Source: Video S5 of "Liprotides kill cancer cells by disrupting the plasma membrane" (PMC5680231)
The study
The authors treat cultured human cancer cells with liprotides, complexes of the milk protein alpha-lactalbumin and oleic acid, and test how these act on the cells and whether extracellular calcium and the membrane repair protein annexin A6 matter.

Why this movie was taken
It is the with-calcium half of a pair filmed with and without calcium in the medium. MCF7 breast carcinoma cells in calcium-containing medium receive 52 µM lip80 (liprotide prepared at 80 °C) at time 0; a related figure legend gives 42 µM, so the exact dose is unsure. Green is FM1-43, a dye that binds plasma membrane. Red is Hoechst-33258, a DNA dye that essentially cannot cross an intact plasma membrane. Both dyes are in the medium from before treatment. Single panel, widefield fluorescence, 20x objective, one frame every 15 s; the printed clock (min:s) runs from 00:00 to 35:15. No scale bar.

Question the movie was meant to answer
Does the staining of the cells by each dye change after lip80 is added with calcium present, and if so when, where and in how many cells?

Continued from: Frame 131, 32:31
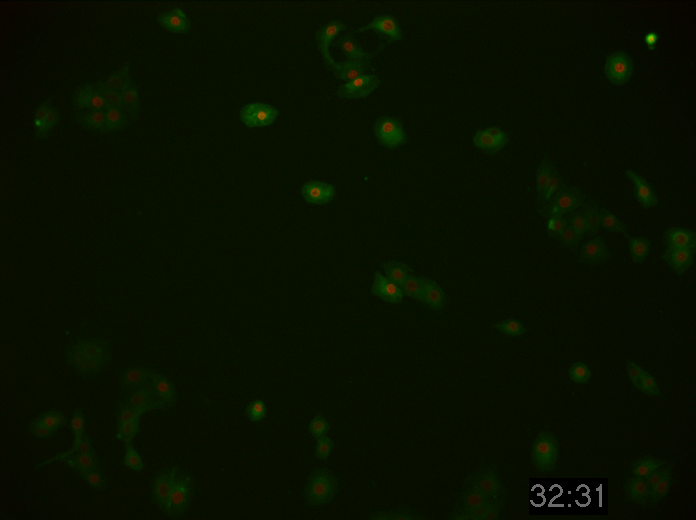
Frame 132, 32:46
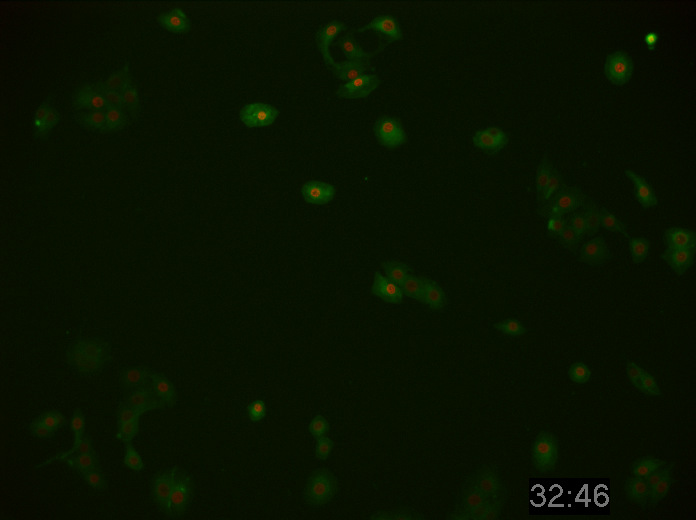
Most MCF7 cells did not visibly change their permeability over these 15 s: both dyes lift by about 8% in nearly every cell together with the medium's glow, which points to illumination rather than entry. One cell departs from this. The small rounded cell in the lower field gains about 15% in nuclear Hoechst, roughly twice its neighbours' shift, which may be the start of a faster leak. Any leak elsewhere is still too slow to register between neighbouring frames, and no cell blebs or detaches.

The stained nuclei are informative in themselves. In the cell with the bright edge spot, Hoechst marks a round nucleus with a darker patch inside, and several others are similarly uneven. The dark patches are probably nucleoli, which hold little DNA, so these nuclei seem to keep their normal organisation. The lowest cell of the group near the top is different: its nucleus is brighter and has shrunk by about a third since 20:00, which could mark chromatin beginning to condense. Its touching neighbour holds much less Hoechst, as in the central group. That again suits cell-by-cell differences in lesions or resealing, although differences in DNA content could contribute.

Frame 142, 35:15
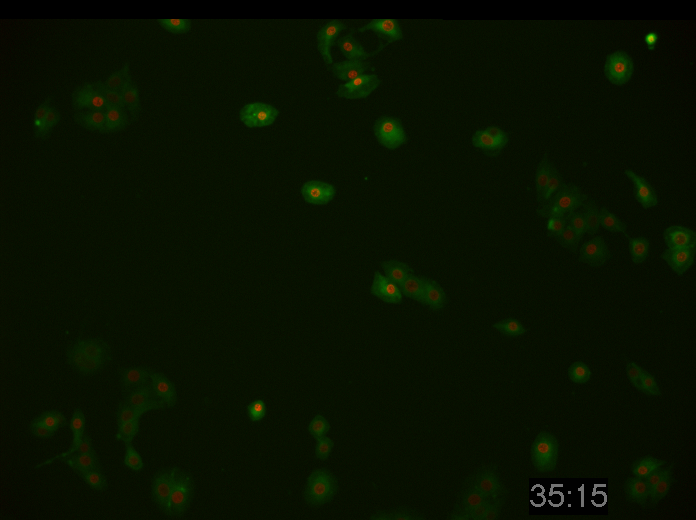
One MCF7 cell now loses its barrier fast. In the small rounded cell of the lower field, nuclear Hoechst climbs by more than half in these 2.5 min, most of it in the first minute, and overtakes all but the brightest attached nuclei; FM1-43 rises by about a third and the cell outline shrinks by several per cent. It does not swell or bleb, so this looks like a membrane that suddenly passes dye freely rather than one that bursts. The other cells continue the gradual course, gaining about a fifth in both dyes, while the cell once covered by the drifting body has long levelled off in Hoechst. The cells along the top edge are cut off by a blank strip in the final image, so they have not retracted.

At 35 min, then, essentially every visible cell carries both dyes, very unevenly. Most show a gradual, accelerating rise, and at least one a sudden one. Slow entry suits small or intermittently resealed lesions from lip80's oleic acid; a sudden switch could mean that lesions have outrun resealing, which is a guess. Calcium-dependent repair involving annexin A6 could be limiting the leak, but testing that needs the calcium-free movie, and untreated cells are needed to exclude Hoechst passage through intact membranes.

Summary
MCF7 cells rely on an intact plasma membrane to keep Hoechst off their DNA and FM1-43 out of their internal membranes. Lip80 delivers oleic acid, which probably disturbs lipid packing; calcium entering through lesions can trigger annexin-based repair. At 00:00 only one compact, probably already dead cell carried both dyes clearly. FM1-43 then rose slowly in nearly all cells, doubling by about 03:16. A trace of Hoechst was separable on many nuclei by about 05:00, became visible by eye in the strongest by about 10:16 and in most by 17:46, and kept rising to the end. Two cells stand out: the cell once covered by the drifting body filled over about 15 min and levelled off after about 28:00, and the small rounded cell in the lower field gained more than half its Hoechst again in about a minute from 32:31. No attached cell visibly burst or blebbed, but at least one nucleus contracted. Small or resealing lesions fit the slow course, but neither lesions nor repair was visible.

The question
Yes, staining by both dyes increases with calcium present. FM1-43 leads, rising gradually in nearly all cells from the first minutes. Hoechst enters the same cells, faintly from about 05:00, and by 35:15 marks essentially all of about 63 attached nuclei, from faint to brighter than the dead cell. About 14 of them exceed half the first leader's final level. The frames at 08:31, 17:46, 26:46 and 35:15 show this best. In the calcium-free partner (Video S4) nuclei follow a similar slow phase for about 15 min, but then each rises severalfold within minutes, half of them by about 23:30 and all by about 34 min; here such a switch is rare by 35 min. That fits calcium slowing the final barrier loss, from one movie each and with display settings unknown. It does not show that annexin A6 is responsible, and there are no untreated cells. Hoechst passage through intact membranes is not excluded: in cervical cancer cells passive entry was negligible for 20 min, but raised cytosolic calcium opened a route (PMC7948979).

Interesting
1. Isolated cells take up more of both dyes. By 35 min the ten most isolated nuclei hold about three times the Hoechst, and their cells about twice the FM1-43, of clustered ones. Contacts may shield membrane or limit lip80 per cell; cell thickness is an alternative. The association is fairly certain in this field, its cause is not. Confocal imaging at varied density, with labelled lip80, would test it.

2. Touching cells differ persistently in Hoechst, as in the central group, although across the field high Hoechst and high FM1-43 go together by the end. Cells may differ in lesions, resealing or DNA content. The difference is fairly certain, its cause is not. Imaging annexin A6-GFP and a calcium reporter, then restaining DNA after fixation and permeabilisation, would separate these.

3. The initially dead cell keeps nearly the same Hoechst throughout but gains about three quarters in FM1-43, mostly by 23:16. Dye may keep partitioning into dead membranes, perhaps loosened by oleic acid, so FM1-43 gain need not report new breaches. Bleaching of Hoechst does not explain the shift. Confidence is low to moderate. Pre-killed cells imaged with and without lip80 would test it.

